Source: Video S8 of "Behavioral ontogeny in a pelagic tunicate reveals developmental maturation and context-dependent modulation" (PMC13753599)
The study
The authors film wild-derived Oikopleura dioica, a planktonic tunicate, as larvae, juveniles and adults, track body points with DeepLabCut, and use unsupervised analysis to compare behaviour across life stages and, in adults, inside and outside the house.

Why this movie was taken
It is an example clip of a juvenile (about 16-18 h post-fertilization) assigned to one state, S4, of a hidden Markov model fitted to body-posture features. Single view of a circular agarose arena in sea water, 10 mm across and 3 mm deep, under infrared light (850 nm) with a monochrome camera. No stain or fluorescent marker. Recordings were made at 30 frames/s; the playback speed of this clip is not stated. Calibration given for tracking: 11.56 µm per pixel, presumably at full frame size. No clock or scale bar.

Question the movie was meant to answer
What do the animal's body posture and movement look like during this model-defined state?

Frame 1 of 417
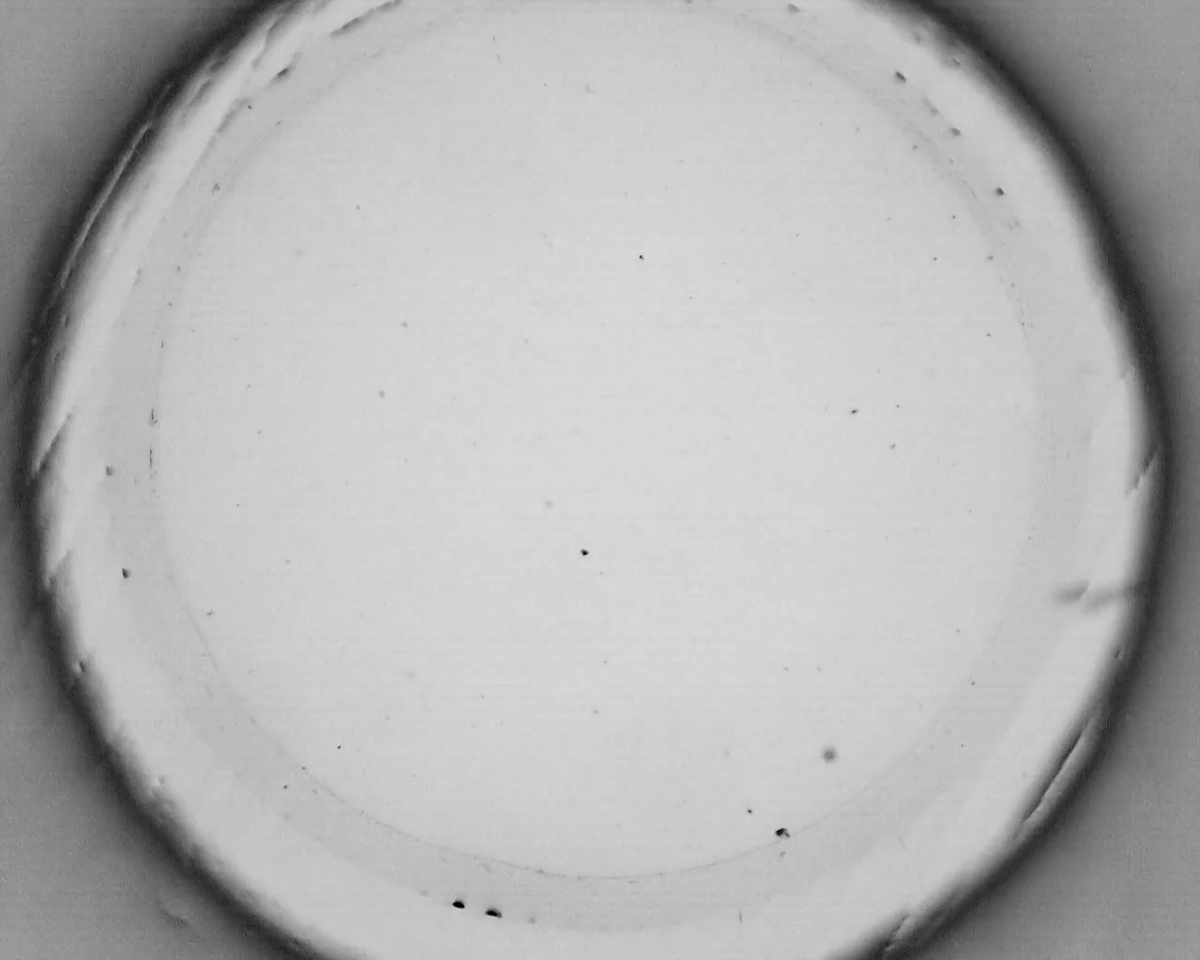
A juvenile *Oikopleura dioica* is a compact trunk attached to a muscular tail. The trunk holds the brain, a gravity-sensing statocyst, the feeding organs and the epithelium that secretes the mucous house. The tail has a stiff but flexible notochord flanked by two bands of muscle cells, driven by motor neurons in the caudal ganglion and nerve cord. In other work, alternating contraction of the two bands bends the tail for swimming, and beating inside the house pumps feeding water. By 16-18 h the tail has normally shifted its angle to the trunk, so it can fold beneath the body as well as undulate.

The experiment asks which combination of posture and movement the model groups as S4. The label is statistical, so its behavioural meaning must come from the animal itself.

The likely juvenile is a dense body roughly 0.1 mm across near the arena's margin, with a paler stub on one side. The dense part is probably the trunk and the stub perhaps the tail base or a folded tail, since no long extended tail is resolved. Other dark specks could be debris or further animals, so movement must confirm its identity. No house is visible, though a transparent one could escape detection. One frame cannot show whether the animal is resting or beating its tail.

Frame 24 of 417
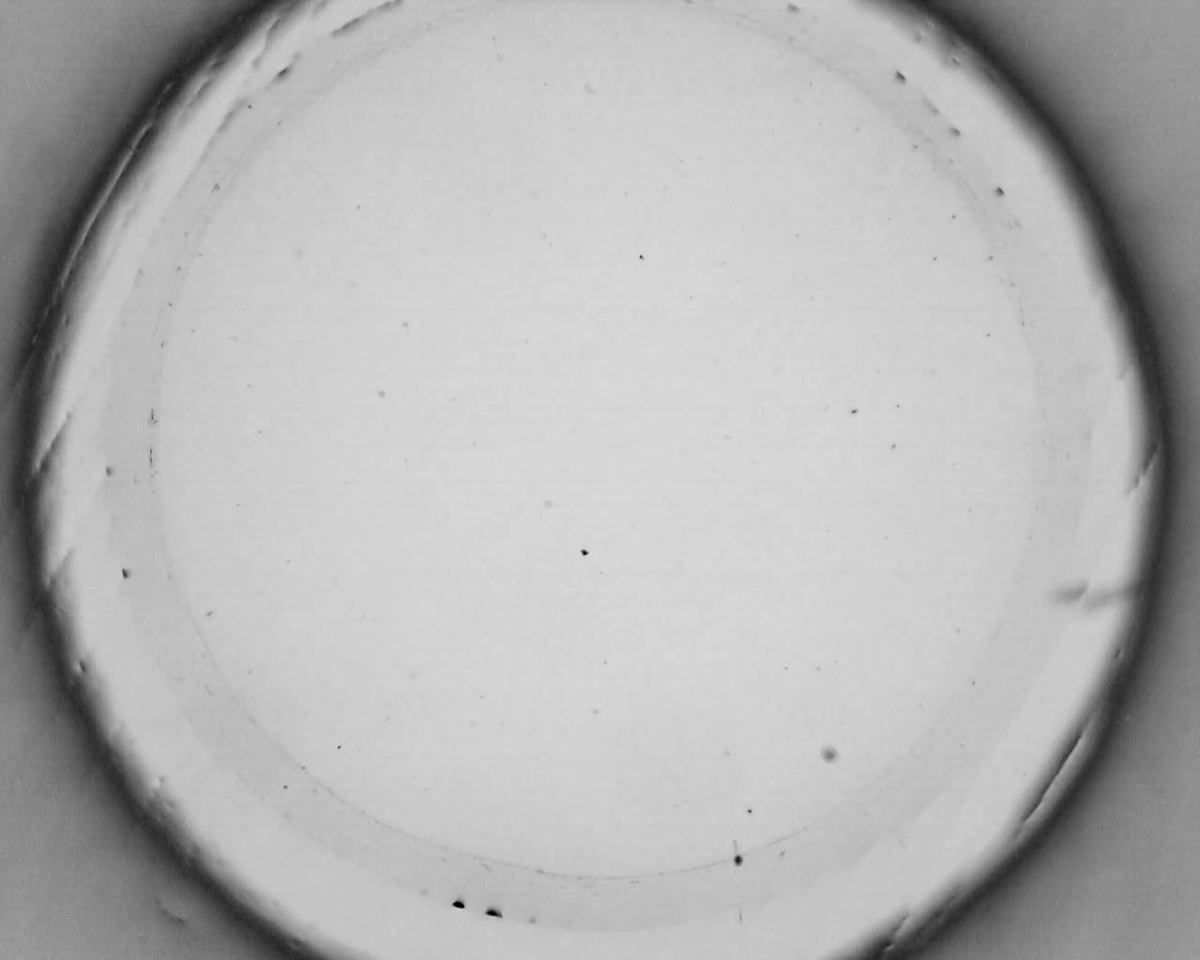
The dense body is the juvenile: it swims trunk-first for about 0.65 mm in the first 0.4 s (if playback matches recording speed), then turns sharply and stops by about 0.7 s, while the surrounding specks stay put. The average near 2 mm/s, with faster surges, rules out drift.

The tail is beating strongly. It shows as a knob or faint streak in a new place beside the trunk in almost every frame, so strokes are happening although 30 frames/s is too slow to follow each one. Alternating contractions of the two muscle bands probably supply this thrust, with the notochord resisting shortening.

At the end of the run the tail sweeps round to the leading side of the trunk, and the animal backs up about 0.1 mm. It then pivots and advances about 0.1 mm toward the wall. That sequence suggests strongly asymmetric bends used for braking and steering. In the last few frames the trunk holds its place and the tail lies extended behind it. So far, the clip pairs a short, fast swim and turn with an abrupt stop.

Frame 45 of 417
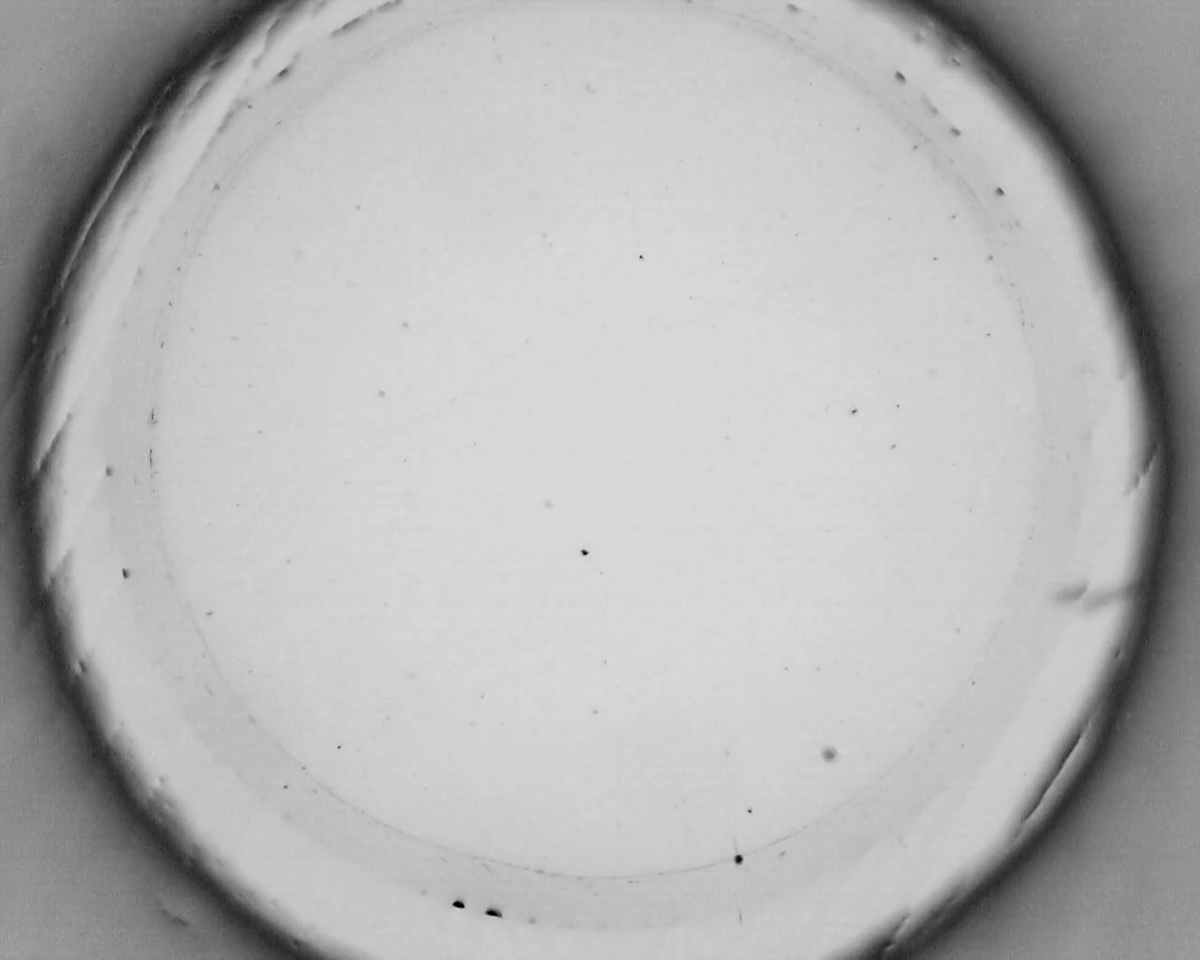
The juvenile stays stopped near the margin for this 0.7 s (if the clip plays at recording speed), apart from a slow slide of about 7-8 µm toward its tail side that the fixed specks do not share. The swim had ended within a frame or two of the last visible stroke, which fits the low inertia of an animal this small: drag stops the body as soon as tail thrust ends. The caudal motor circuit is therefore probably driving the tail muscles weakly or not at all.

The tail stays extended behind the trunk rather than folding beneath it, and becomes narrower and fainter while staying nearly straight. Its muscle bands may be relaxed, leaving the elastic notochord to hold the shape. The narrowing could also mean that the flattened tail has rolled toward its edge. No beating is resolved. The slide, at roughly 11 µm/s, is over a hundred times slower than the swim and runs backward, so it is probably passive. It also argues against a body fixed firmly to the agarose, while sinking along the viewing axis would not show.

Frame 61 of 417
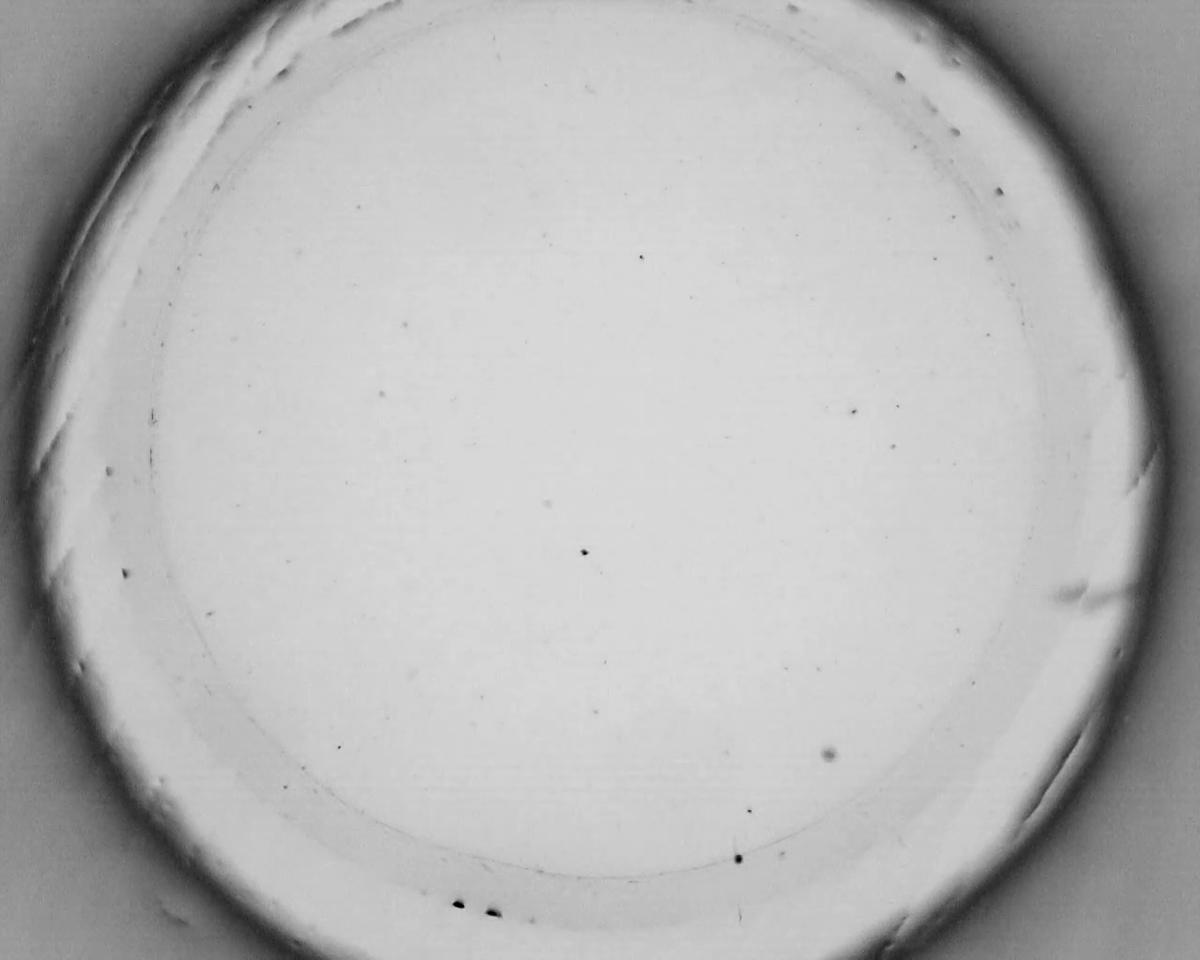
The juvenile stays paused: over this half second (if playback is at recording speed) no stroke or turn occurs, and the tail keeps the same direction behind the trunk. The halt is sustained, lasting over a second in total, rather than a momentary gap between strokes. Tails of this species beating inside the house make about 6 to 11 beats per second at 15-25 °C (PMC10688231), so comparable propulsive beating should have moved or rotated so small a body several times over. The caudal motor circuit is probably quiet, or driving the muscle bands too weakly to produce thrust.

The unchanged heading also means that no asymmetric bend is steering the animal. The slow slide toward the tail side continues, by about 6 µm, at much the same pace as before. So steady a creep looks like passive transport, by sinking at a tilt or a weak current, and does not fit a trunk held firmly on the agarose.

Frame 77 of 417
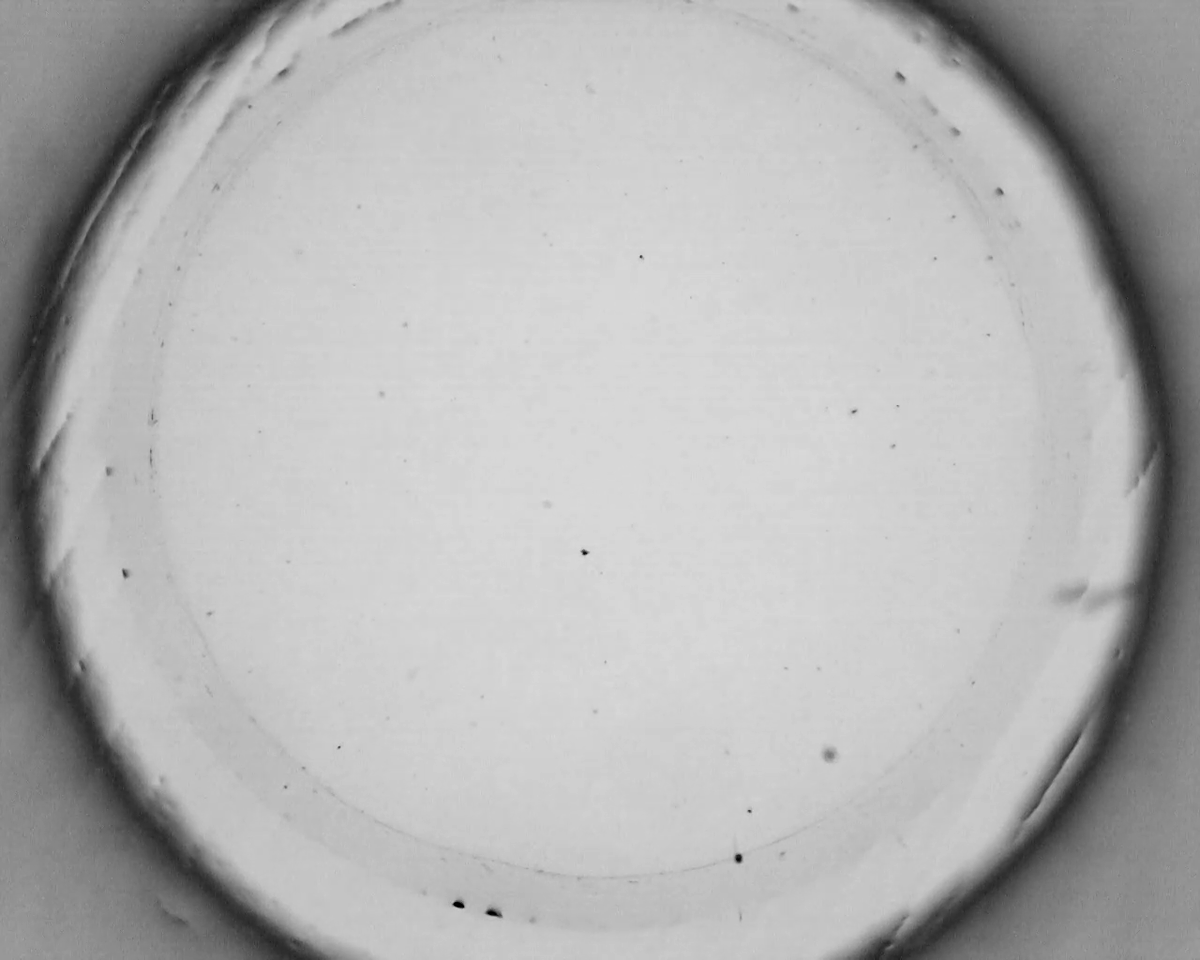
The juvenile remains paused, extending the quiet period to about 1.8 s if playback matches recording speed. Its faint tail still points away from the trunk in the same direction, with no resolved bend, fold or turn. The trunk slides about 5 µm more toward the tail side, bringing the total since the stop to nearly 20 µm. The movement is smooth, without jumps, and nearby specks do not share it, so it is a real displacement of the body; its slow, even pace suits passive drift better than strokes.

The lasting absence of strokes makes low motor drive to the tail muscles more likely than a brief gap between beats, though it cannot distinguish a silent caudal circuit from weak, non-propulsive contractions. In this clip, S4 may therefore correspond to a nearly stationary, tail-extended posture following a short swim. However, the labelled state's start and end are not marked, so the opening swim may or may not belong to it.

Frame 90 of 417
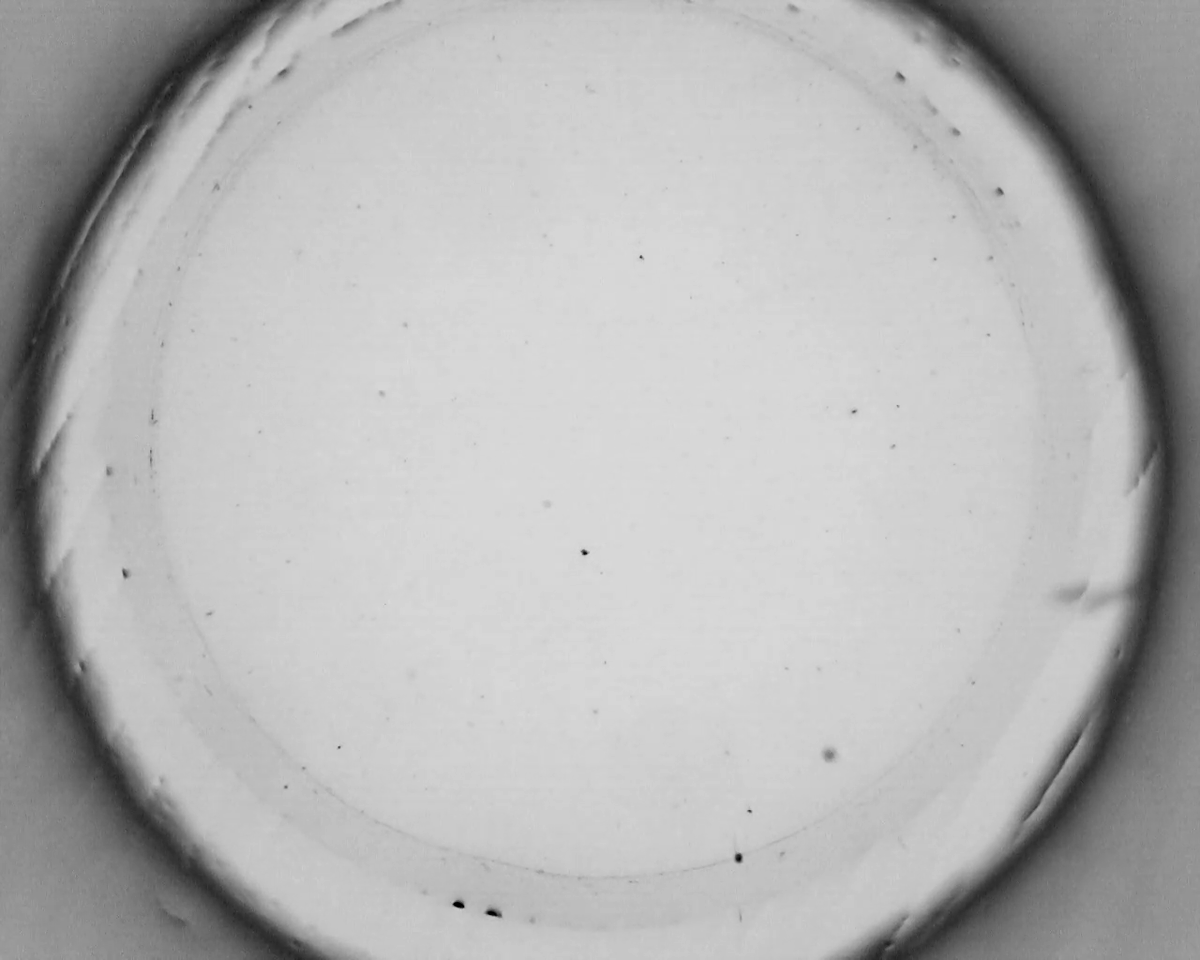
The juvenile stays paused, so the quiet period now lasts about 2.2 s if playback matches recording speed. The trunk keeps its heading near the margin, and the faint tail still extends behind it at the same angle, with no stroke, fold or turn resolved. The slow slide continues, by about 5 µm over this interval, at the pace it has kept since the stop.

Low drive from the caudal motor circuit to the tail muscles remains the simplest explanation for the missing strokes. A body suspended in the water and carried by slight sinking or a weak current fits the steady creep better than one resting firmly on the agarose. Heartbeat, ciliary activity and small muscle contractions could all continue unseen at this resolution, so the pause shows absence of swimming rather than general inactivity.

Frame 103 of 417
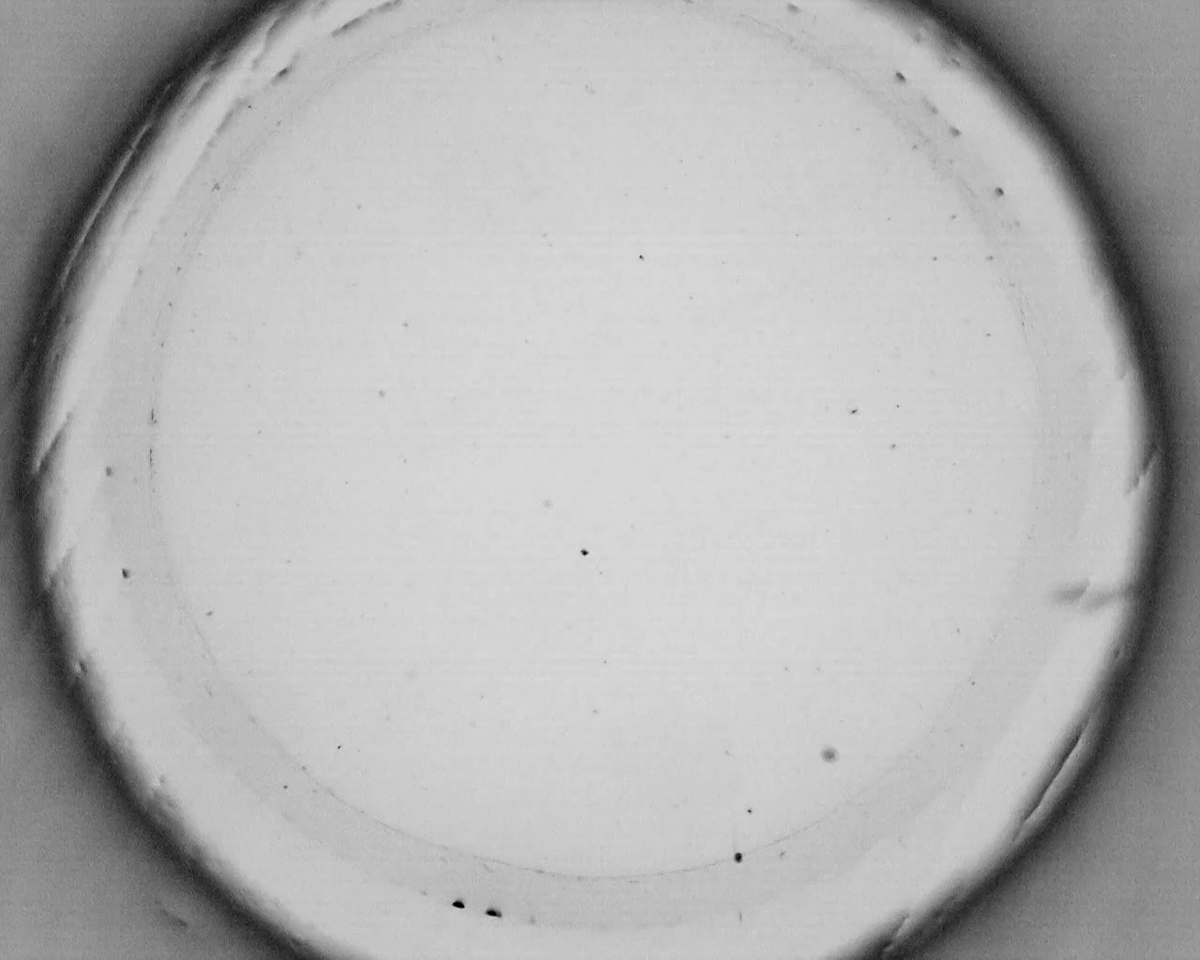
The juvenile remains paused, for about 2.6 s in total if playback matches recording speed. The trunk keeps its heading near the margin, and the barely visible tail still extends behind it with no resolved beat, bend or fold. The trunk has slid another 5 µm or so toward the tail side, continuing the even creep, while neighbouring specks stay fixed. A stroke would have given an abrupt jump, and none appears.

The longer pause adds support for sustained low drive to the tail muscles, but it does not show what is holding that drive down. The caudal circuit could simply be between spontaneous swim bouts, or the nearby margin could be prolonging the pause; no stimulus or response is visible that would separate these possibilities.

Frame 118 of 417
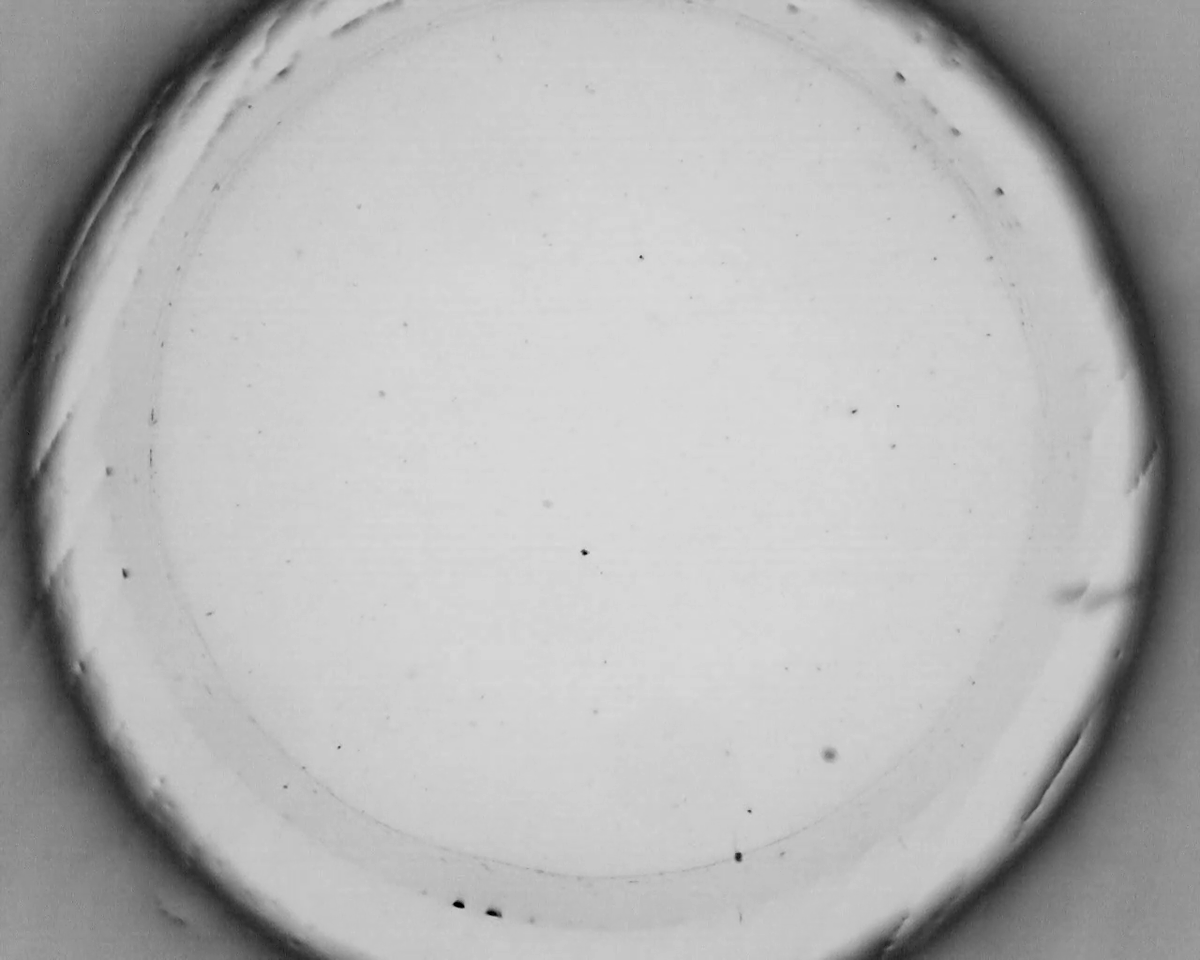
The juvenile is still paused, now for about 3.1 s if playback matches recording speed. Its trunk keeps the same heading near the margin, and the faint tail still extends behind it, with no stroke, fold or turn resolved.

The trunk slides another 6-7 µm toward the tail side, while neighbouring specks hold their places. The backward creep is probably passive, through sinking at a tilt or a weak current. Tail-driven swimming moved this animal trunk-first and far faster, so the creep does not signal renewed output from the caudal motor circuit. The centre of the trunk is also starting to look less dense and its outline slightly longer and narrower, which neighbouring specks do not share. A body that was seen partly end-on, and is slowly tipping toward side view, would change in this way.

